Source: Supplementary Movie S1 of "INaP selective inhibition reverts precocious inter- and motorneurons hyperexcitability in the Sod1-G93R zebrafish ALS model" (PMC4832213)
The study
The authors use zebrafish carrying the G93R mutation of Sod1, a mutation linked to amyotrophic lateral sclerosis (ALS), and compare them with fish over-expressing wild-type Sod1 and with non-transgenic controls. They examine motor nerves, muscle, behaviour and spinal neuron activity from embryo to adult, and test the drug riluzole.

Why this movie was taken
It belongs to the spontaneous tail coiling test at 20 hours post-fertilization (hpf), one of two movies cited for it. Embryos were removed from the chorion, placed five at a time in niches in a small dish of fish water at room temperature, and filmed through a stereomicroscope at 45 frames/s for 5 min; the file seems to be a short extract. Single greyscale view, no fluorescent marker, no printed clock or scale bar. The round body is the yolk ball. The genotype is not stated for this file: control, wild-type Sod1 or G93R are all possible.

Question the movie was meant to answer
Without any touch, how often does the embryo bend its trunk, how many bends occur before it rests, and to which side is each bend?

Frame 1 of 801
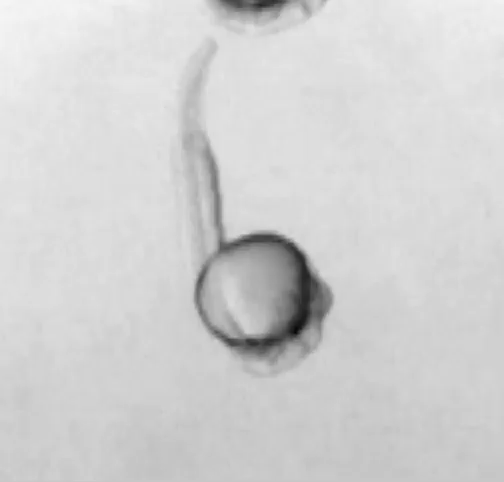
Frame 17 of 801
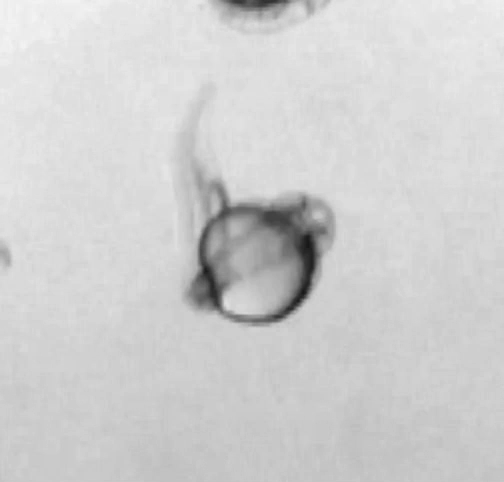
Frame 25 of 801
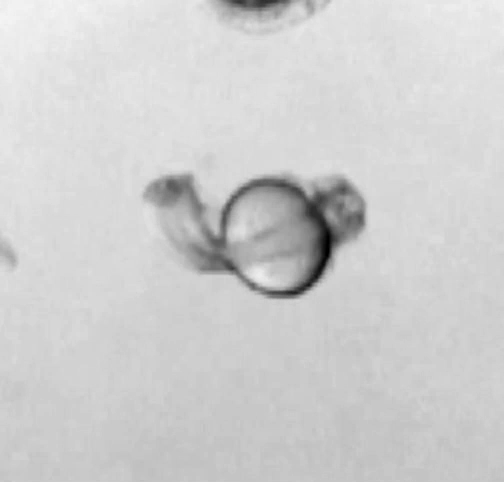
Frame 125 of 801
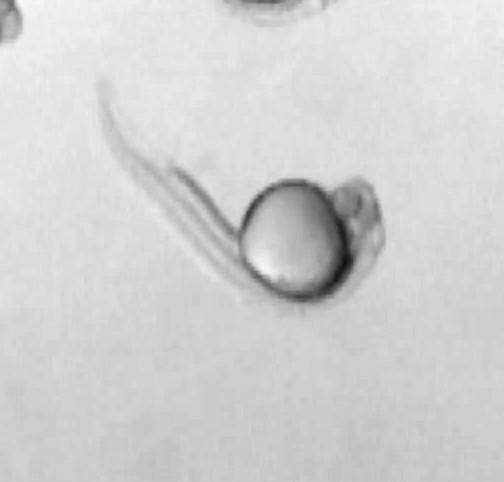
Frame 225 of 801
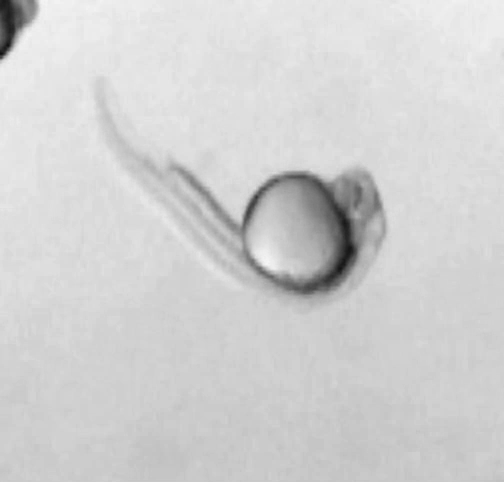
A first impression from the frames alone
Coils seem to fall into two mechanical classes: those that flip the embryo to its other flank with a large turn, and those that do neither. If the image is not mirrored, the resting flank facing the viewer is left (frame 1), left (46), right (275), left (503, only partly on its side), left (549) and right (755). Coils 2, 3 and 5 therefore flip the embryo, while coils 1 and 4 do not. By rough eye estimate, and taking the shorter turn, body heading changes by about 120-130 degrees in coils 2 and 5 in the same rotational sense, by about 85-95 degrees the opposite way in coil 3, and by less than about 40 degrees in coils 1 and 4. Coils 2 and 5 start from the same flank and end almost alike. A guess: a bend toward the dish floor levers the body over, while a bend toward the viewer does not. That would give a provisional order of left, right, left, left, right and could recover the bend side this lateral view hides. Five coils cannot establish classes, and coil 4 began from a half-rolled pose.

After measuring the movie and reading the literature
Embryo's big turns come from rolling over
When a loose zebrafish embryo twitches it sometimes rolls onto its other side, and because its body is curved around the yolk that roll alone makes its trunk appear to turn sharply, so the pattern neither proves two kinds of twitch nor reveals which side contracted.

The test the first reader's mechanism needs, knowing whether each bend went toward the floor or the viewer, cannot be run on this film: none of five bends could be assigned. What follows concerns the visible outcome in two embryos.

A dechorionated 20 hpf zebrafish embryo lies on one flank and bends its trunk sideways, toward or away from the camera. The first reader saw that coils 2, 3 and 5 leave it on the other flank with a large turn, while 1 and 4 do not, and proposed two mechanical classes.

The flips are real. Ventral side relative to heading gives flanks L, L, R, L, L, R. An automatic silhouette comparison agrees: the pose after a coil matches a mirror image of the pose before it in 10 of 10 flips across Movies S1 and S2, and a plain turn in 11 of 11 other intervals, three of the 21 being near ties. The turns are also real: trunk heading changes by +41, +126, -102, +23 and +126 degrees, against -7 and +3 with no coil. In S2, seven flips change it by 94-156 degrees and five non-flips by 1-29, though one merged pair without net flip changes it by 68.

But the large turn is mostly what rolling a curved body looks like. The embryo bends around its yolk, so head tip and trunk point roughly 85 degrees apart, from 48 to 112 across both films. Rolling over reverses that angle, and this accounts for 58-103 degrees of each flip's trunk change. The bisector of head and trunk turns 42, 41, -24, 44 and 30 degrees in coils 1-5, no larger in flips than in non-flips. The head tip moves opposite to the trunk in 10 of 10 flips. Coils 1 and 4 also pass through strongly rolled views before returning to the same flank, so 'neither flip nor turn' is not a separate kind of movement.

Some results go against a purely geometric reading. The bisector turns in the same sense as the trunk in 10 of 10 flips, which curvature does not force. In S2 it turns 29-64 degrees in flips and 8-26 in single non-flips, although the merged pair gave 76. A modest true coupling may exist. Landmarks were unblinded and a first tracker failed.

Bend side stays unknown because a left and a right bend give the same outline when depth is reversed; that is inference from geometry.

The source paper's coiling figures, 6 and 7, and its text score rate, repeats and ipsilateral or contralateral bends; I found no flips or turns. Papers opened by keyword do not describe them. The finding is real but ordinary.

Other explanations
1) Bend toward the floor flips, bend toward the viewer does not (first reader). For: mechanically plausible. Not testable here: reversing depth turns a left bend into a right bend with the same outline, and I found no occlusion or focus cue that decides at 17, 477 or 519. Order L,R,L,L,R therefore 0 of 5 verified. About 30%.
2) Outcome set by the last roll during uncoiling. For: rolled views in 5 of 5 S1 coils, and coils 1 and 4 return to the same flank. Against: roll path not measured, same depth ambiguity. About 40%.
3) A real extra in-plane turn linked to flipping. For: S2 mid-axis 29-64 v 8-26, and 10 of 10 same sense. Against: S1 24-41 in flips v 42-44 in non-flips; merged S2 pair 76. About 20%.
4) Two neural coil types: no evidence, under 5%.
5) Stage movement or splicing: resting controls near zero; S2 has torn and repeated frames and shifts, which cannot mirror the embryo. Under 3%.
6) Mirrored image: would swap left/right labels, not flips.

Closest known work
Nearest opened: PMC4832213 (keyword reading), same movies and assay; it scores ipsilateral/contralateral bends but I found no flips or turns. PMC8391278 (keyword): coil counts from pixel change; no roll passage found. PMC8374338 (keyword): coil counts by pixel variance. PMC10293418 (keyword): coiling assay; no flip or orientation passage found. PMC4179717 (keyword): side of coils from recordings in paralysed animals. PMC3525839 (keyword): pacemaker drive of coiling. Left as new: only the small measurement that flank change and trunk turn go together through body curvature in two embryos. A full-text or non-open source may already say it.

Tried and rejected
Automatic mask and Hough heading tracker: wrong arrows in several frames, replaced by hand landmarks and then checked by silhouette matching. Reading bend side from bands across the yolk or from frame 519: ambiguous in depth. An early idea that the head swings far only in non-flip coils was dropped: the tip moves 43-66 degrees in all five. Genotype from coil rate: the frame rate of the extract is unknown.

